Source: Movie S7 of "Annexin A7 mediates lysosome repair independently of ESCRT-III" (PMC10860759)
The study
The authors damage lysosomes in cultured human cancer cells with LLOMe, a compound converted into a membrane-damaging form inside endolysosomes, and test what annexin A7 (ANXA7) does in the response.

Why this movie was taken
It is the autophagy-inhibitor condition, paired with a vehicle control. MCF7 breast cancer cells stably express EGFP-LC3 (green, a marker of autophagosomes); some also transiently express ANXA7-mRFP (red). Cells were pretreated with 3-methyladenine (3-MA, 10 mM, 30 min), which blocks autophagosome formation. LLOMe (5 mM) was added after the first frame. Live spinning-disk confocal imaging; the printed clock runs 0 to 21.50 min, with uneven frame intervals (about 10 s to 1 min). Scale bar 20 µm.

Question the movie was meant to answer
With autophagy inhibited, how are ANXA7 and LC3 distributed in the cells over time after LLOMe, and how do the two signals relate in space?

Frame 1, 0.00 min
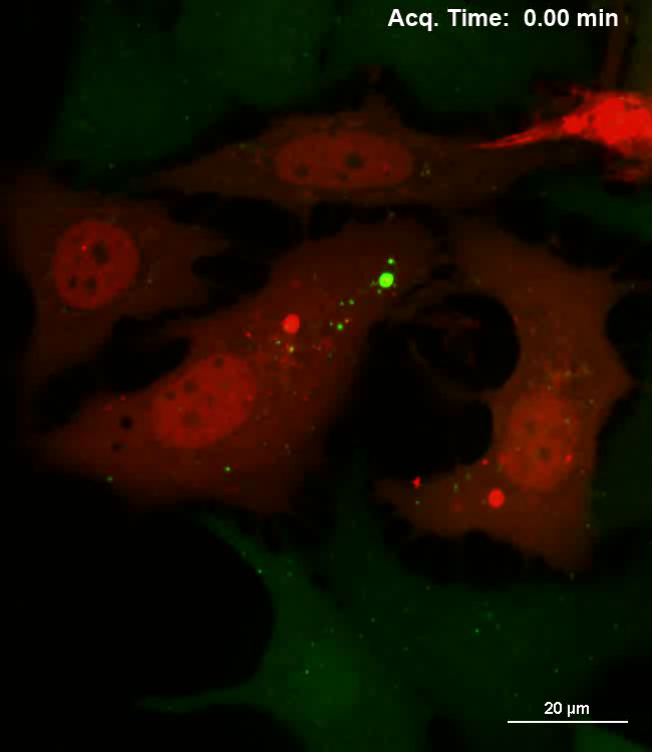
These MCF7 cells are at rest, just before LLOMe breaches their lysosomes. Annexin A7 binds acidic phospholipids when calcium rises, so leaking lysosomes could draw it from the cytosol onto their membranes. LC3 is normally soluble and enters membranes only once lipidated, either on autophagosomes, which need the PI3-kinase VPS34 that 3-MA inhibits, or directly on damaged lysosomes, a route known from other work to be largely insensitive to VPS34 inhibition. The experiment therefore asks where ANXA7 goes when autophagosome formation is suppressed, and whether LC3 goes with it.

For now ANXA7 is mostly unbound: in the moderately expressing cells it fills cytoplasm and nucleus, is often stronger in the nucleus, and spares the nucleoli. Two cells also hold an ANXA7 body about 3 µm wide without evident LC3, probably overexpressed protein that has aggregated or been taken into lysosomes, where mRFP survives acid. LC3 is largely diffuse, with sparse puncta, as expected under 3-MA. The central cell is the exception, with one large LC3 body and a trail of smaller ones, probably structures formed before the drug. The brightest ANXA7 cell looks compact and may be stressed by overexpression. Untransfected neighbours show LC3 alone.

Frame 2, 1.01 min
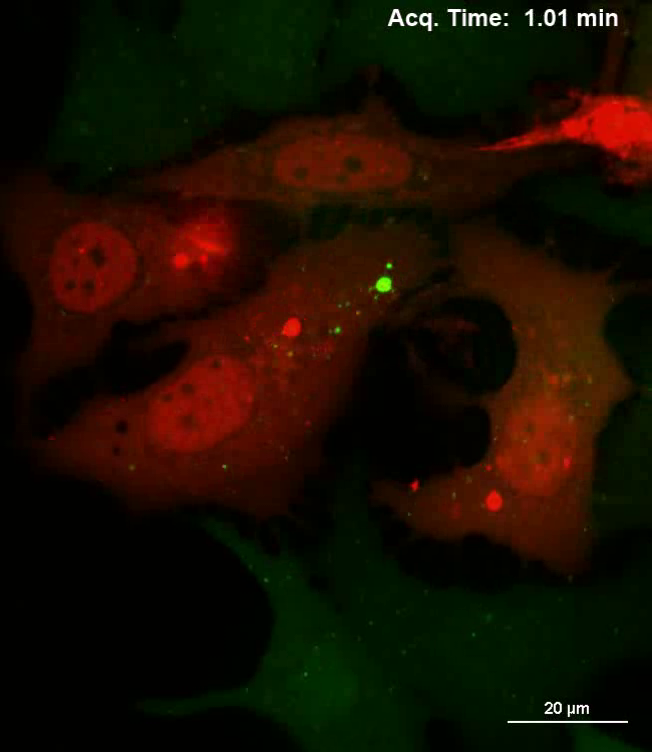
At most a minute after LLOMe addition, the cells show no clear lysosomal response. LLOMe must first enter endolysosomes and be polymerised by cathepsin C before it breaches the membrane, so a short lag is expected. ANXA7 remains mainly diffuse in cytoplasm and nucleus, without a wave of new puncta or rings, and the preexisting ANXA7 bodies stay in place, still without LC3. In the central cell the large LC3 body persists while its small companions have shifted or left the focal plane, which fits ordinary vesicle traffic better than new LC3 lipidation.

The one striking change is a hazy ANXA7-rich mass, about 10 µm across, beside the nucleus of the left-hand cell. Its size, blur and lack of LC3 make it a poor match for ANXA7 on individual lysosomes; it is more probably a loose cell or fragment stirred up by the drug addition and lying above focus, though a local ANXA7 accumulation cannot be excluded yet.

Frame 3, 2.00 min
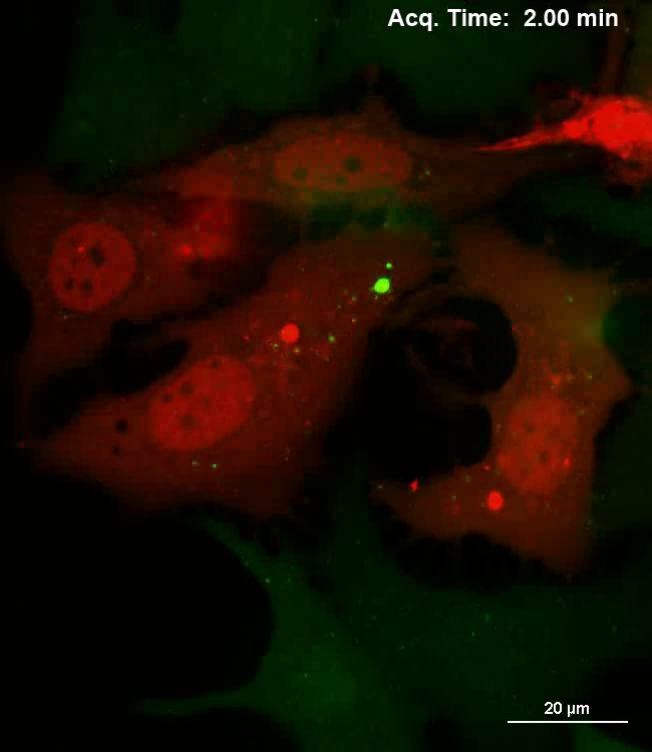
Two minutes in, the cells still show no coordinated lysosomal damage response. ANXA7 stays diffuse in cytoplasm and nucleus with no new rings or wave of puncta, so either few lysosomes have ruptured or their calcium leak is still too small or brief to hold ANXA7 on membranes. LC3 also stays mostly soluble, with no burst of puncta.

In the central cell, the ANXA7 body shifts about 1 µm and looks rounder, and nearby LC3 puncta move a similar distance, so its organelles remain mobile. The large LC3 body persists without ANXA7. A few tiny puncta near the ANXA7 body seem to carry both signals, but they were already there a minute ago and are not clearly a response.

The hazy ANXA7 mass by the left-hand cell has dimmed and spread, which favours loose or out-of-focus material over stable recruitment to lysosomes. Faint LC3 haze now borders the upper and right-hand cells, probably from neighbouring cell edges or material above focus.

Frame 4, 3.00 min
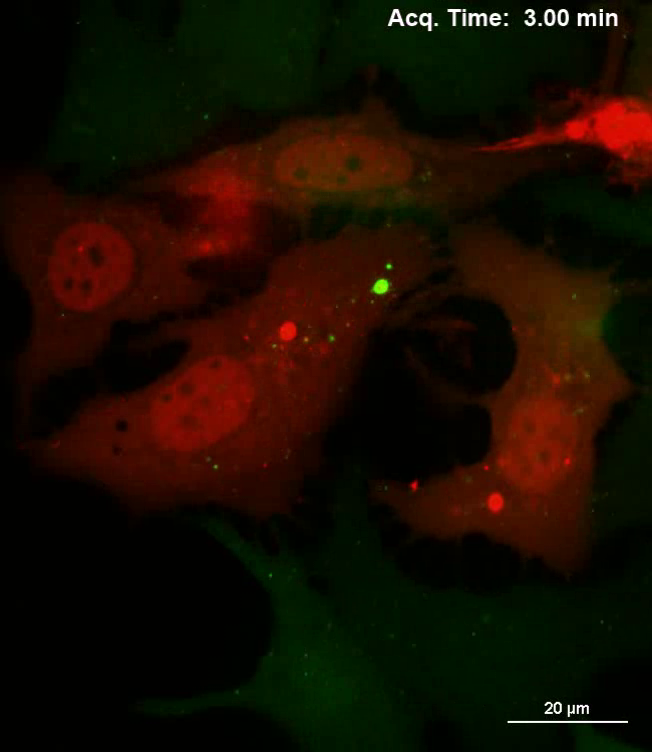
Three minutes in, the lysosomal response is still not visible. ANXA7 stays diffuse in cytoplasm and nucleus, with no rings or new wave of puncta, and LC3 remains mostly soluble. LLOMe is probably still building up and polymerising inside lysosomes, or the leaks are too small to raise calcium enough to hold ANXA7 on membranes.

In the central cell, the ANXA7 body and the large LC3 body remain separate and barely move, while the small LC3 puncta between them rearrange by a micrometre or two, as trafficking vesicles do. One punctum beside the ANXA7 body carries both signals, but such dots predate this interval, so it is weak evidence for joint recruitment.

The hazy ANXA7 mass has brightened again and now reaches across the border between the left-hand and upper cells, which favours material lying over both. The brightest ANXA7 cell looks fuller and smoother, with a rounded bulge at the base of its process. This could be early rounding of a stressed cell or a slight focus change.

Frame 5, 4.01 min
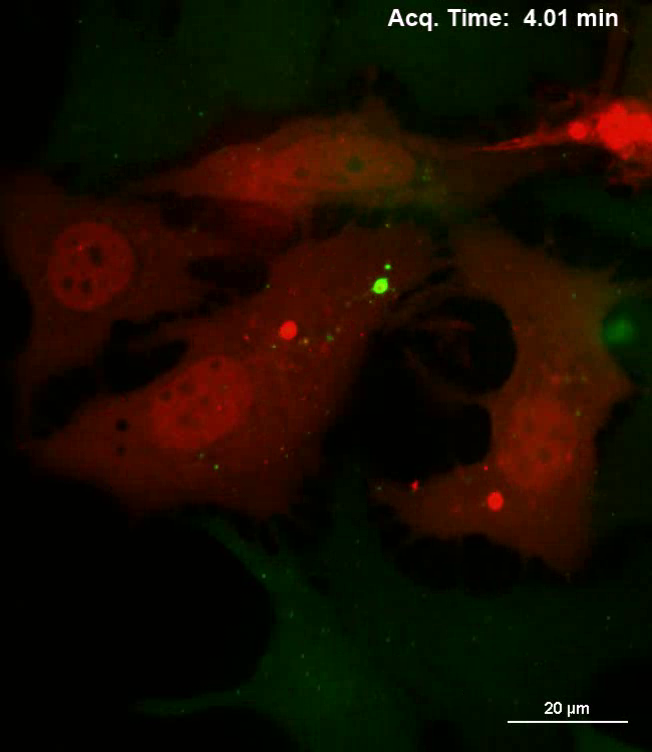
Four minutes in, lysosomal damage has still not drawn ANXA7 onto membranes in any clear way: it remains diffuse in cytoplasm and nucleus, with no new rings or wave of puncta. LC3 is also still mainly soluble, and the slight changes in its tiny puncta, including those in the untransfected lower cell, are within ordinary movement through focus.

The hazy ANXA7 mass has left the border of the left-hand cell and now overlaps the upper cell, blurring the edge of its nucleus. Such a shift within a minute, crossing cell boundaries, strongly favours loose or overlying cell material. The LC3 haze beside the right-hand cell has likewise gathered into a blurred, rounded body about 5 µm wide, too large for a typical autophagosome and probably a bleb or part of a neighbouring cell above focus.

In the central cell, the dual-signal punctum beside the ANXA7 body persists, so it is a lasting structure, though not evidence of new recruitment. The rounded bulge on the brightest ANXA7 cell is more distinct, which fits blebbing or rounding under stress.

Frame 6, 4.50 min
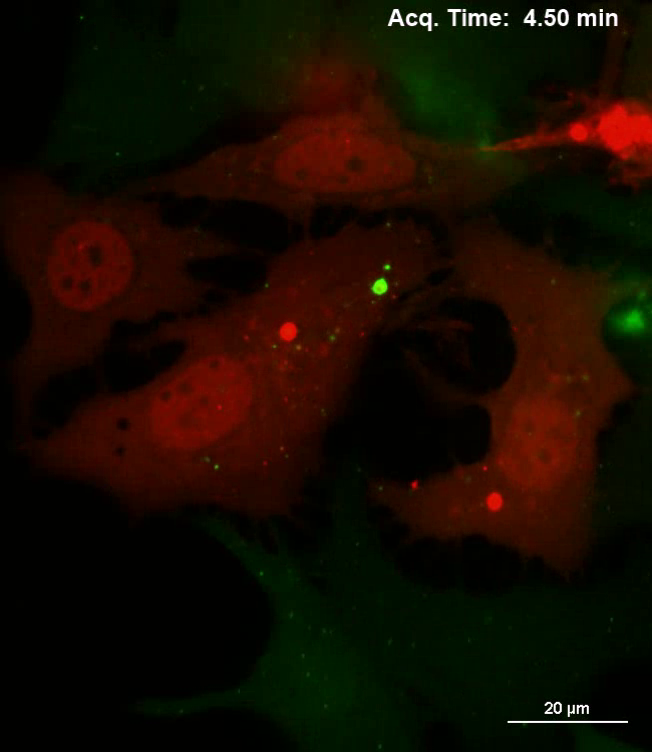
ANXA7 has still not moved onto lysosomes four and a half minutes in, so any leaks remain too few or too weak to hold it there visibly. It stays diffuse, with no new rings or coordinated wave of puncta. A few faint ANXA7 dots near the central cell's ANXA7 body are slightly clearer, but this is within focus-level variation.

The upper cell, now free of the hazy ANXA7 material, shows a sharp nucleus richer in ANXA7 than its cytoplasm, with dark nucleoli, and thin strands bridging the gap to the central cell. Its earlier brightness therefore came largely from overlying material, now fainter along its far edge, rather than from ANXA7 redistribution. A diffuse LC3 haze beside this cell and the brighter, irregular LC3 body by the right-hand cell are also probably loose or overlying cell material.

In the central cell, the large LC3 body and the dual-signal punctum both persist, with no burst of LC3 lipidation around them.

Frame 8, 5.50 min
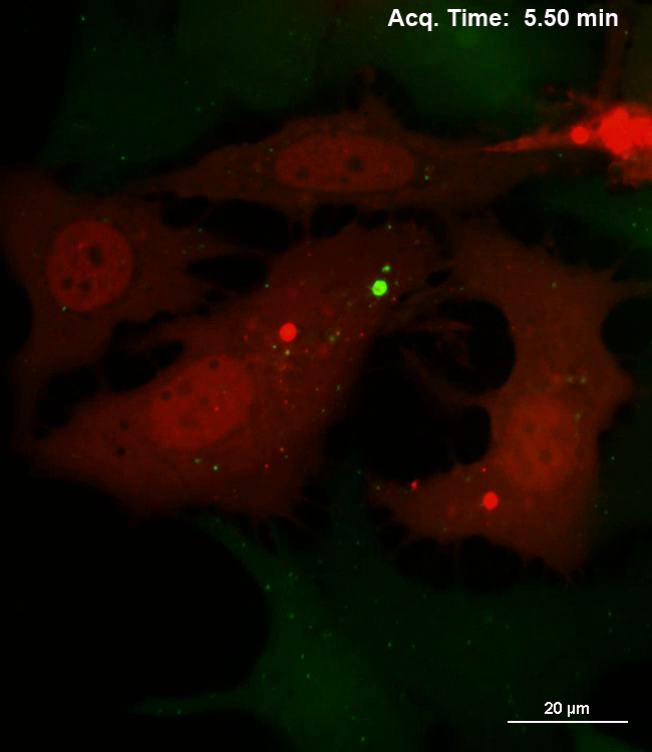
ANXA7 still shows no clear recruitment to damaged lysosomes at five and a half minutes. It remains diffuse in cytoplasm and nucleus, without rings or a coordinated rise in puncta. LC3 also stays mainly soluble. Its puncta look slightly crisper in several cells, including the untransfected lower one, but small focus changes could explain this without new lipidation.

One compartment is changing. In the tapered end of the central cell, the larger of two round, ANXA7-free compartments, about 2 µm across, pales and shrinks within the last half minute, while its smaller neighbour stays. It may be a vacuole or swollen endosome collapsing, or a droplet or vesicle leaving the focal plane; nothing here identifies it.

The LC3-bright material beside the right-hand cell is gone, leaving an empty gap, while the ANXA7 haze above the upper cell also clears. Such rapid loss without a change in the adjacent cells supports drifting cell material, rather than a lysosomal response.

In the central cell, the large LC3 body keeps a dimmer centre, compatible with LC3 around a vesicle, and still lacks evident ANXA7. The small punctum beside the separate ANXA7 body retains both signals. The right-hand cell's ANXA7 body shifts less than 1 µm, consistent with ordinary intracellular movement.

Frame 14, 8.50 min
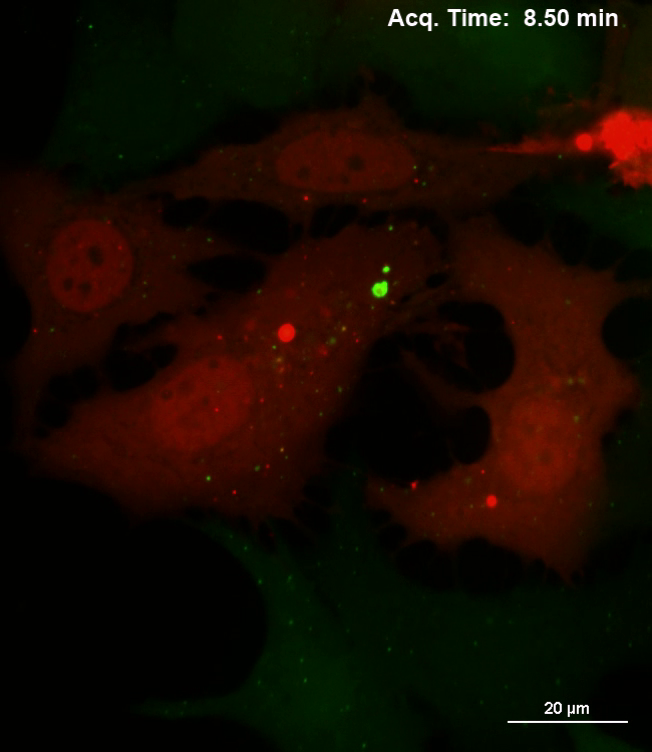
ANXA7 is now gathering on small structures in several cells, the first plausible sign that lysosomes are leaking. The first punctum appears along the lower side of the upper cell at 6.0 min and brightens there until about 8 min; a second joins along that side at 7.0 min and one near the cell's LC3 dots at 7.5 min. Another marks the left-hand cell's edge, and the central cell shows clearer scattered puncta. Brightening in place fits soluble ANXA7 binding membranes as lysosomal calcium escapes, although the focal plane is also sinking toward the cell base and other vesicles or small aggregates remain possible. Most ANXA7 is still diffuse.

The right-hand cell gains no clear puncta, but its ANXA7 body shrinks from about 2.8 to 1.9 µm between 5.0 and 8.5 min, while the central cell's body keeps its size. It may be losing content, dissolving or leaving focus. Both ANXA7-free compartments in the central cell's tapered end are gone by 7.0 min.

LC3 does not follow with a comparable burst. Most new ANXA7 puncta lack it, so ANXA7 recruitment does not seem to need LC3. Sparse LC3 fits 3-MA, but it may also be early for lipidation. The large LC3 body shows a clearer rim and a small lobe, consistent with LC3 around an enlarged vesicle, still without evident ANXA7.

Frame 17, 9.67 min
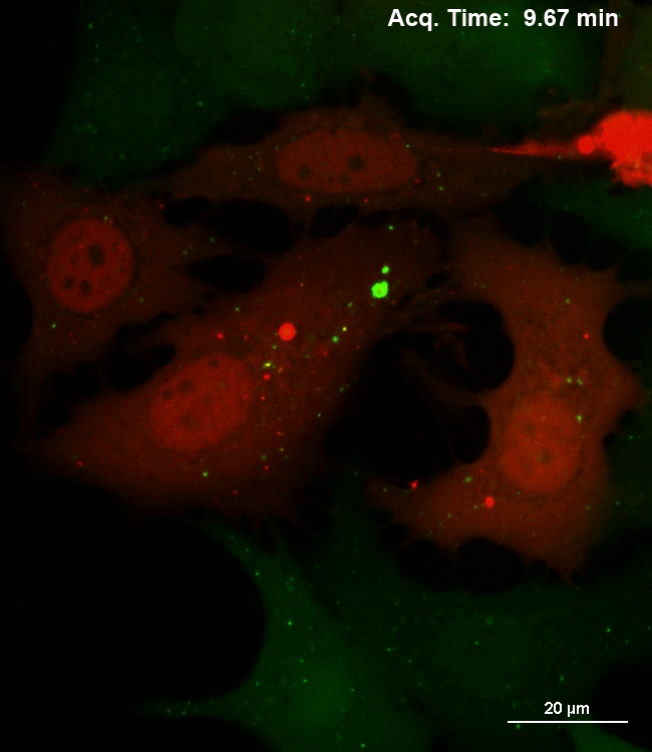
ANXA7 is joining a few more structures at 9.7 min, but the response remains sparse rather than cell-wide. A punctum appears at the central cell's outer edge at 9.0 min, and one near the right-hand cell's outer edge is faint at 9.0 min and clear by 9.6 min; neither has evident LC3. Each could mark a leaking lysosome or another vesicle. Small ANXA7 dots also become visible beneath the left-hand cell's nucleus. The upper cell keeps its two lower-edge puncta, while the one near its LC3 dots fades.

The focal plane rises between 9.0 and 9.6 min, because nuclei sharpen and LC3 puncta sharpen together even in untransfected cells. This is probably refocusing rather than sudden lipidation, and it can also hide puncta near the cell base, such as the one at the left-hand cell's edge. The right-hand cell's ANXA7 body does not regain its size on refocusing and is now about 1.6 µm across, so its shrinkage is probably real: it may be a lysosome losing content or an aggregate dissolving.

Several dots between the central cell's nucleus and its large LC3 body carry both signals, but similar dots existed earlier. They show that some structures can hold ANXA7 and LC3 together, while many ANXA7 puncta still lack LC3.

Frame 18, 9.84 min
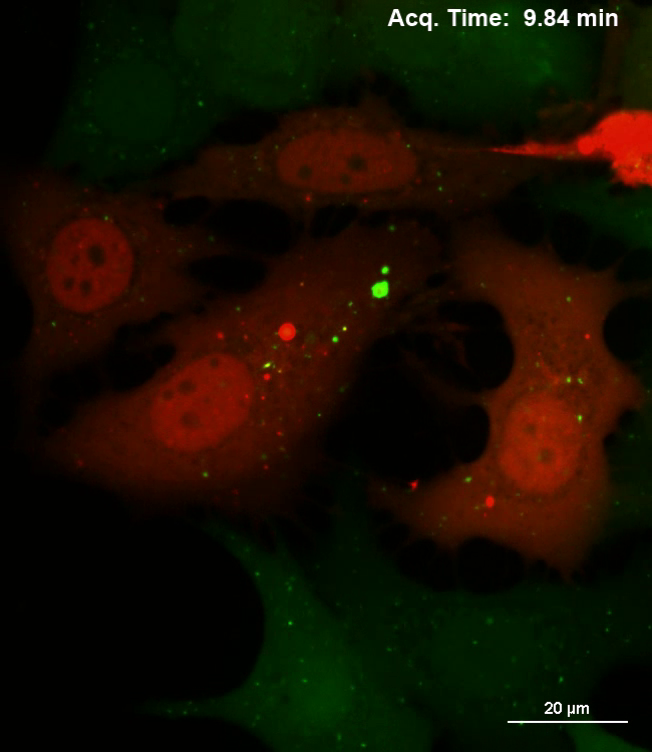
ANXA7 recruitment has not visibly advanced in these ten seconds, so the sparse response is neither spreading quickly nor dissolving. In the right-hand cell, the ANXA7 punctum near the outer edge persists without evident LC3, so ANXA7 is stably held on, or packed into, that structure. Two of the upper cell's lower-edge ANXA7 puncta also remain, though weaker. Several small ANXA7 puncta in the central cell dim while LC3 dots beside the right-hand cell's nucleus look slightly crisper. Opposite changes in different cells over so short a time fit a small focal shift better than ANXA7 release or new LC3 lipidation.

The two signals keep their earlier relation: the small dot between the central cell's ANXA7 body and large LC3 body still carries both, while the two large bodies each remain single-marker. The right-hand cell's cytoplasm is pitted with tiny ANXA7-poor spots, probably organelles excluding soluble protein. If any are lysosomes, they have not gathered visible ANXA7 rims.

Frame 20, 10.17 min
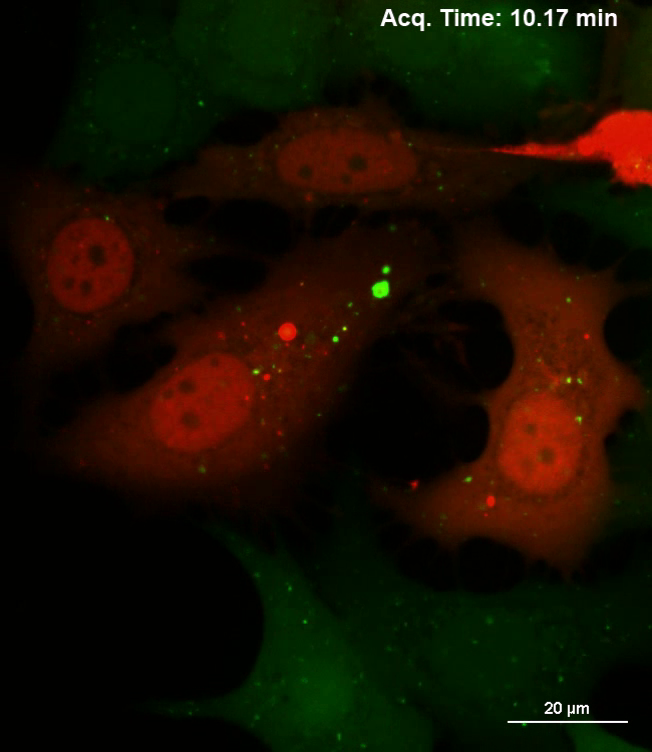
An LC3-positive vesicle in the central cell moves independently of its ANXA7-marked neighbour, while the wider response to LLOMe stays sparse. The LC3 dot just outside the nucleus travels about 2 µm toward the nuclear edge in 20 s, an average pace compatible with intermittent, probably microtubule-based, transport. The small ANXA7 spot beside it hardly moves, so the two lie on separate structures despite having been close together. The dual-signal dot nearer the large LC3 body persists in place, so both close neighbours and apparent true overlap exist in the same cell.

ANXA7 gains no new rings or puncta, and the right-hand cell's outer-edge punctum remains without evident LC3. The upper cell's lower-edge ANXA7 puncta blur or fade, and peripheral LC3 dots soften in several cells, while the right-hand nucleus becomes crisper. This is better explained by a higher focal plane than by ANXA7 release or LC3 delipidation.

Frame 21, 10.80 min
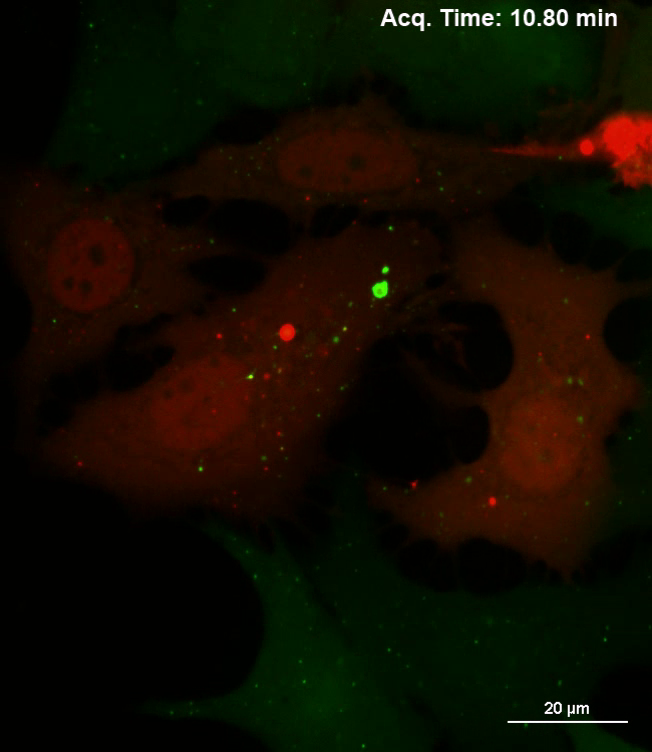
ANXA7 remains on small structures near the base of these cells, but the apparent loss of nuclear ANXA7 over these 40 s is not convincing as export. The nuclei and nucleoli blur in several cells while peripheral dots of both markers sharpen, even LC3 dots in untransfected neighbours, so the focal plane has probably dropped. The upper cell's lower-edge ANXA7 puncta become crisp again, supporting persistence rather than release. More ANXA7 puncta show below and beside the central cell's nucleus; some were faint before, so few can be counted as new recruitment.

Most of these puncta lack evident LC3. The LC3 dot by the central nucleus moves about another micrometre and stays apart from its ANXA7 neighbour, while the dual-signal dot nearer the large LC3 body persists. That body's dim centre is clear again, without an ANXA7 rim.

In the brightest ANXA7 cell, a rounded ANXA7-filled swelling, about 2–3 µm wide, stands out at the process base and the body looks lumpier, consistent with blebbing under stress, though the focus shift may contribute.

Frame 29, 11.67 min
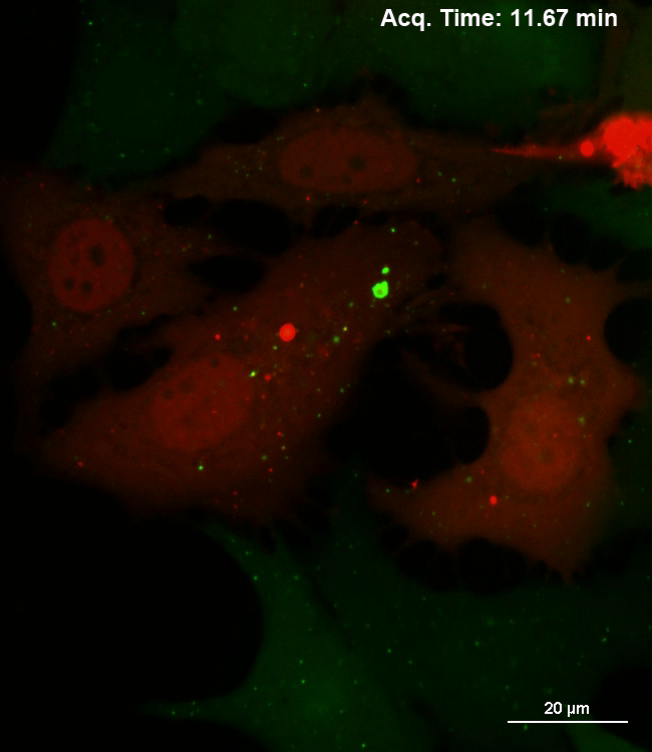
ANXA7 stays on scattered small structures without spreading to a lysosome-wide response. The one possible gain is in the right-hand cell, where a faint ANXA7 spot above the nucleus becomes a tight group of two or three dots over the last half minute, without evident LC3. A few leaking lysosomes holding ANXA7 could produce this, but so could vesicles clustering or a small focal shift, since nuclei are also slightly sharper.

Established ANXA7 puncta in the upper and right-hand cells persist, favouring stable attachment or packaging over transient binding to brief calcium leaks. The central cell's LC3 dot by the nucleus moves under 1 µm, so its earlier run has slowed, and it remains apart from its ANXA7 neighbour. The dual-signal dot persists too, while the large LC3 body keeps its dim centre without an ANXA7 rim. LC3 shows no burst.

The rounded swelling on the brightest ANXA7 cell hardly changes, so it is more likely a stable swelling than an actively cycling bleb.

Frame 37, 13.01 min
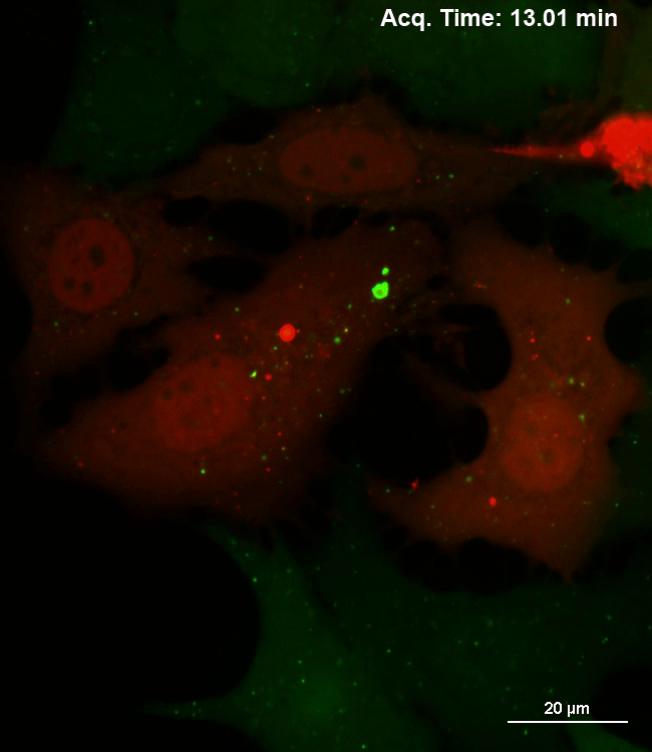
ANXA7 is gathering on a few more structures in the right-hand cell, the clearest local gain so far, though the response is still far from lysosome-wide. Above the nucleus, a second ANXA7 spot emerges about 3 µm from the earlier group at around 12.5 min and is distinct by 12.8 min. A small elongated patch also appears at this cell's edge facing the central cell and persists. Nearby LC3 dots and the older ANXA7 punctum stay similarly sharp, so a focus shift alone is a weaker explanation. Calcium leaking from individual lysosomes could produce these spots, but a vesicle moving into the plane could too, and the edge patch may instead be plasma membrane or a protrusion.

None of the new spots carries evident LC3, and the neighbouring LC3 dots do not gain clear ANXA7. In the central cell, the dual-signal dot persists, the LC3 dot by the nucleus is now nearly stationary, and the large LC3 body still lacks an ANXA7 rim. LC3 shows no burst, as expected if 3-MA is suppressing autophagosome formation.

